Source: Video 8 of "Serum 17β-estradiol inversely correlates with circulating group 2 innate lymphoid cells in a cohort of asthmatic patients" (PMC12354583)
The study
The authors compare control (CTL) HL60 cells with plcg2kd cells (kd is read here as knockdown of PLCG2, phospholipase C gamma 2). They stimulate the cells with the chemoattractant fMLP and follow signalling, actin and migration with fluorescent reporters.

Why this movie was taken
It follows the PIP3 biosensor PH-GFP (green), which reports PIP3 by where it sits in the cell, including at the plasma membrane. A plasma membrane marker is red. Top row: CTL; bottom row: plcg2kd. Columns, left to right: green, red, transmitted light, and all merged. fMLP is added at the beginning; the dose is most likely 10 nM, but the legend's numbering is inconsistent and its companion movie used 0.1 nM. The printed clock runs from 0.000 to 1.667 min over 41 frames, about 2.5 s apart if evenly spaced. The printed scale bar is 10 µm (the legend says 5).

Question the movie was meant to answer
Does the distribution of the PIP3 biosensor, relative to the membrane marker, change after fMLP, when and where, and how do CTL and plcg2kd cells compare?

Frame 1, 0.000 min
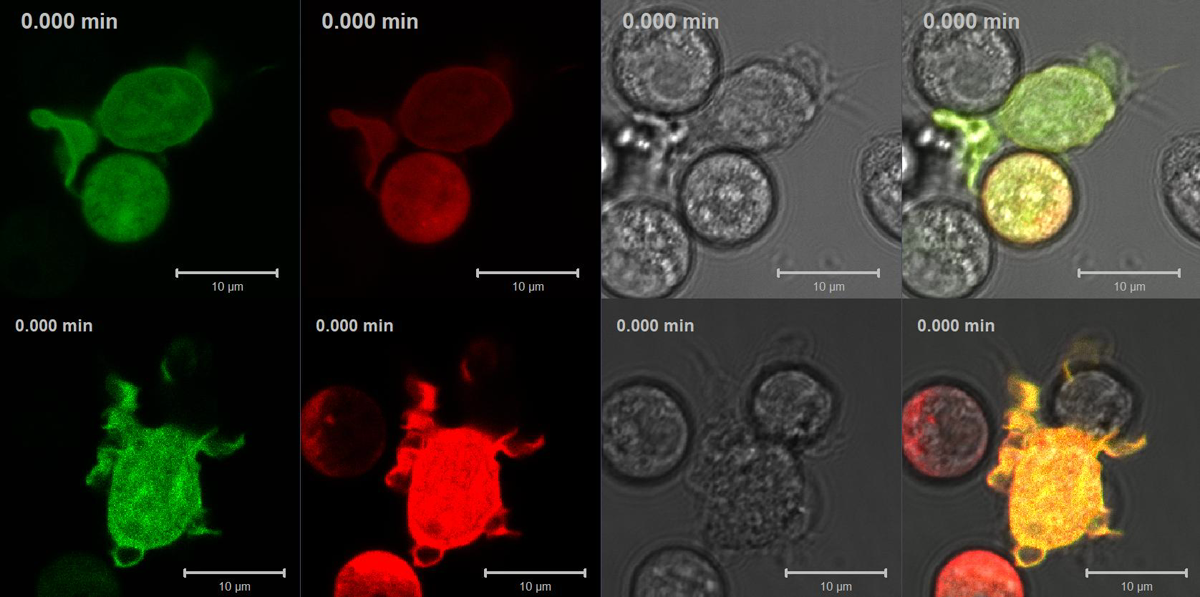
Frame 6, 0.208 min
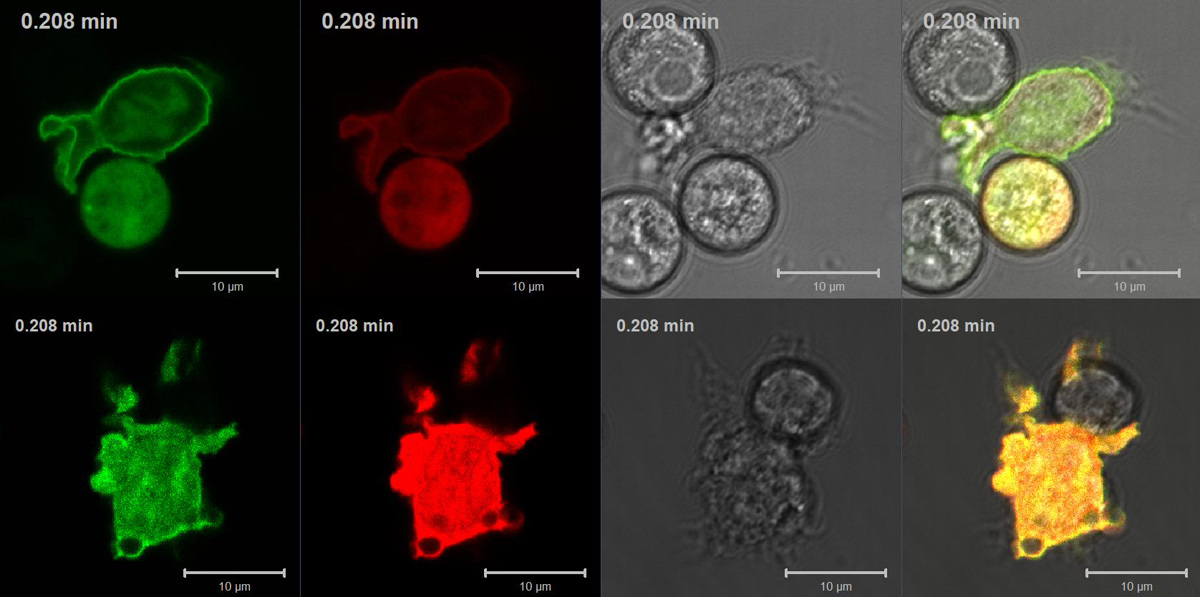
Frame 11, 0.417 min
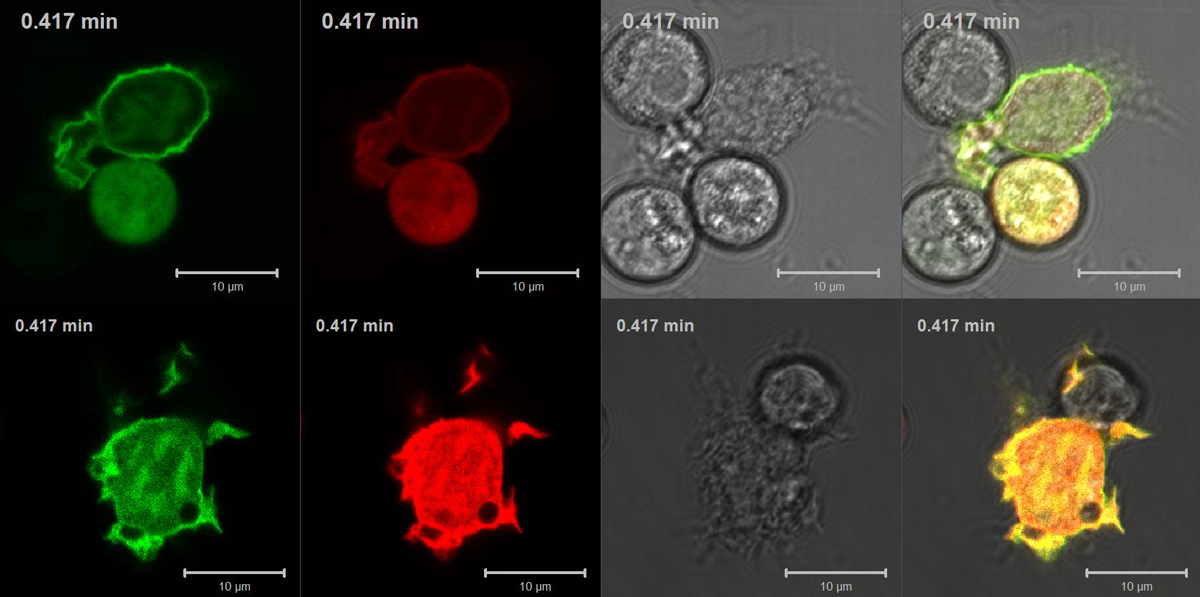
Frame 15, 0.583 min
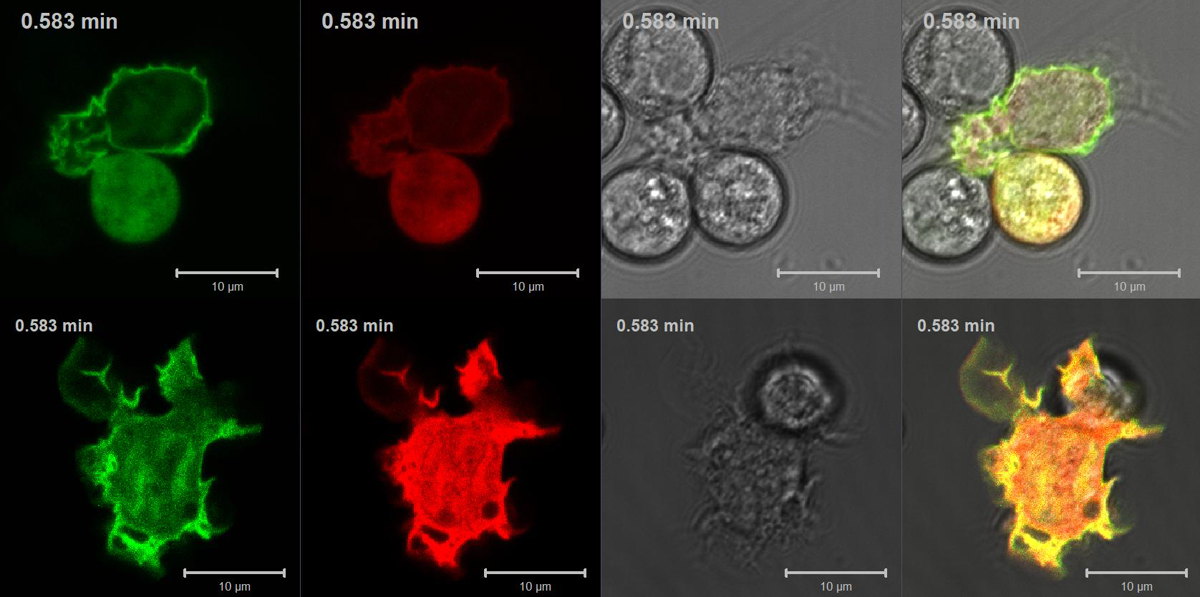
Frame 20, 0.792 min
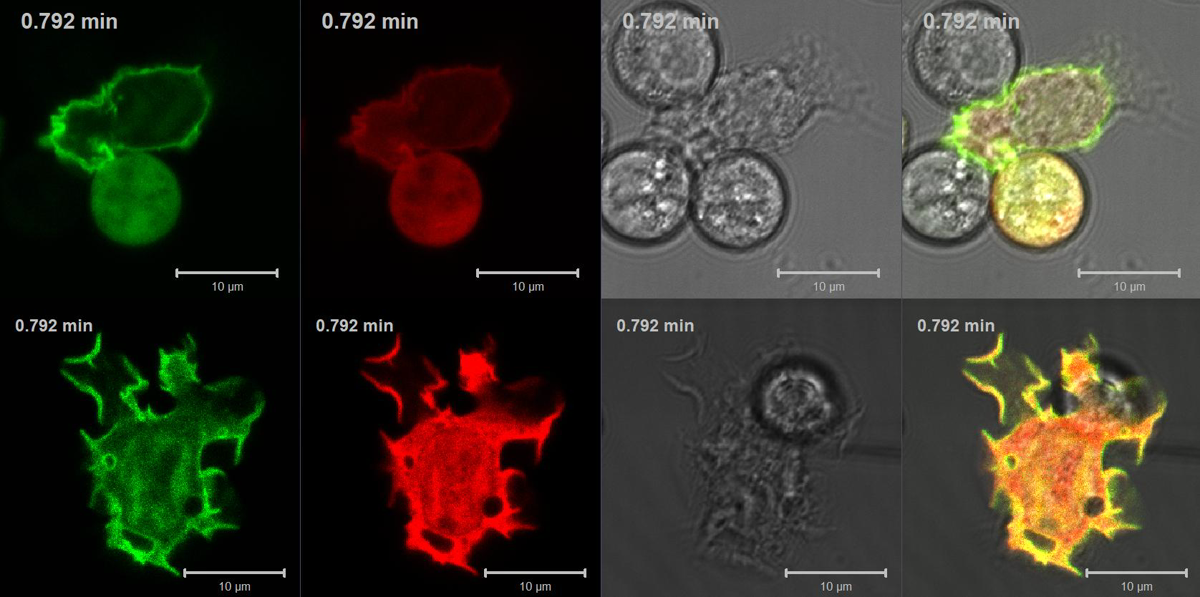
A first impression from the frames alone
Plcg2kd protrusions stay around an unlabelled neighbour and form a PIP3-sensor-rich cup over it. Seen: from frame 1 a faint looped protrusion lies on the edge of the unlabelled round cell. An upper fragment stays there to the end. A dark rounded notch, roughly where the neighbour's edge sits, stays between fragment and body from about frame 14. At about frames 22-31 a concave, PH-GFP-rich crescent lies over or under the neighbour's profile. The notes treat these as free ruffles. Inference: they could be a contact-guided cup, meaning attempted engulfment, membrane nibbling or an adhesive tether. If so, part of the many-sided PIP3 pattern comes from the contact rather than from PLCG2 loss. Known: phagocytic cups in other cells are PIP3-rich. The overlap is seen in one plane only, so contact in depth is not shown.

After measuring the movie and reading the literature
Immune cell flaps at neighbour, no clear cup
In one PLCG2-knockdown neutrophil-like cell, membrane flaps stay at a round unlabelled neighbour for the whole movie, but the bright crescent there does not follow the neighbour's outline and its PIP3 sensor level is within the range of the cell's free protrusions, so an engulfing cup is not shown; contact in depth is untested.

What could not be tested comes first: there is no z-stack, the neighbour is unlabelled, and isolated and paired cells cannot be compared in number. So contact in depth, engulfment and membrane transfer stay open. Everything below is one plcg2kd cell.

Neutrophil-like cells answer fMLP with sheets rich in PIP3. The first reader saw such sheets at a round unlabelled cell and suggested a cup. The association in projection is real: labelled membrane lies on the neighbour's upper-left rim in 41 of 41 frames, the neighbour moves within about 1 µm while two others leave, and a dark notch persists at its lower left. Overlap of the neighbour's disc rises from 19% to 75% in frames 11-16, then falls to about half. Spreading beneath it, a focus change, or both would explain this; that is inference.

The cup is not supported. The upper crescent has a smaller radius than the neighbour in 13 of 13 frames and curves away from it in 12 of 13, clearly in 6. It forms from a rounded veil, as do free arcs on the upper left that touch nothing, where 18 of 20 fits scallop outward. Against this, a lower-right piece is concave toward the neighbour in 6 of 9 frames.

Sensor level gives a mixed answer. With green-saturated pixels removed, the upper crescent exceeds left free protrusions in 20 of 21 frames. With them kept and brightness matched, it exceeds them in 3 of 10 frames at 21-30 but 7 of 8 at 31-41. In 23 of 23 frames some free patches match or beat it. The long-lasting fragment is lower than left free protrusions in 33 of 33 frames from frame 9. A mild late enrichment is possible; a special contact signal is not shown.

The neighbour's small movements follow the fragment no better than free protrusions, so a tether is not demonstrated.

Elsewhere, 0 of 5 movies show a cup, but only one other plcg2kd cell was seen against a round cell (Video 9). Similar free protrusions occur in 3 of 3 plcg2kd rows of Videos 9-11.

The supplied paper id is wrong; PMC12354650 reports PH-GFP in plcg2kd protrusions but, in the passages read, not the neighbour. Its Figure 4 image was not available. PIP3-rich ruffles and neutrophils engulfing neutrophils are known. I judge ordinary ruffling at a neighbour about 75% likely.

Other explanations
1) Weak adhesion or passive steric shaping by the neighbour (compatible with the best explanation), about 35%. For: neighbour stays, fragment on its rim 41 of 41 frames, notch. Against: co-movement not specific to the fragment; resting on a lamella would look alike. 2) Attempted engulfment, about 8%. For: lasting contact, mild late sensor excess, lower-right piece concave toward the neighbour in 6 of 9. Against: upper arc geometry, no closure in 100 s, overlap falls after frame 16, fragment not enriched over left free edges (33 of 33 frames from frame 9). 3) Membrane nibbling, about 3%: neighbour's outline becomes lobed in frames 31-41, but no labelled piece is seen carried off; untested. 4) Contact explains part of the many-sided PIP3 pattern, about 10%: late crescent excess allows a small local part; free left and lower-right margins, away from the neighbour, are also sensor-rich. 5) Focal change contributes to the overlap jump, about 40%: halo 17.1 to 22.5 at frames 11-12 and left veil area rises too, but debris crosses at frame 12. 6) Display: red saturation before about frame 25, green saturation late, and red bleaching; only same-frame ratios are used.

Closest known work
Nearest: PMC12354650 (opened, source): same experiment; PH-GFP-rich protrusions in plcg2kd cells are reported; what is left is only the description of flaps at a neighbour in one cell, with no cup shown. PMC9630474 (opened, keyword passages): capri-kd cells spread faster with very active protrusions; same phenotype family, no neighbour. PMC5813501 (opened, keyword passages): PIP3 patches organise circular ruffles and macropinocytic cups, so a PIP3-rich veil needs no target; mainly Dictyostelium. PMC1716176 (opened, keyword passages): neutrophils engulf other neutrophils in mouse lung, by electron microscopy; fixed, no PIP3. PMC10787834 (opened, keyword passages): review of neutrophil cannibalism. PMC9358840 (listing only, not opened): neutrophil trogocytosis.

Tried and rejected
Earlier ridge ratio with a crescent region reaching 15 px below the neighbour's centre gave crescent about equal to left (0.91-1.13 in frames 21-30); a stricter upper region gave a mild excess, so 'no enrichment' was dropped for 'within the free range, mild late excess possible'. Dropping green-saturated pixels biased the free margin down; replaced by a check. All-pixel ratio superseded. Notch minimum and sharpness tests only suggestive. First co-movement script failed; rerun recovered a known shift in 4 of 4 regions. The arc fit can find the opposite sign (2 of 20 free left fits; lower-right piece 6 of 9).

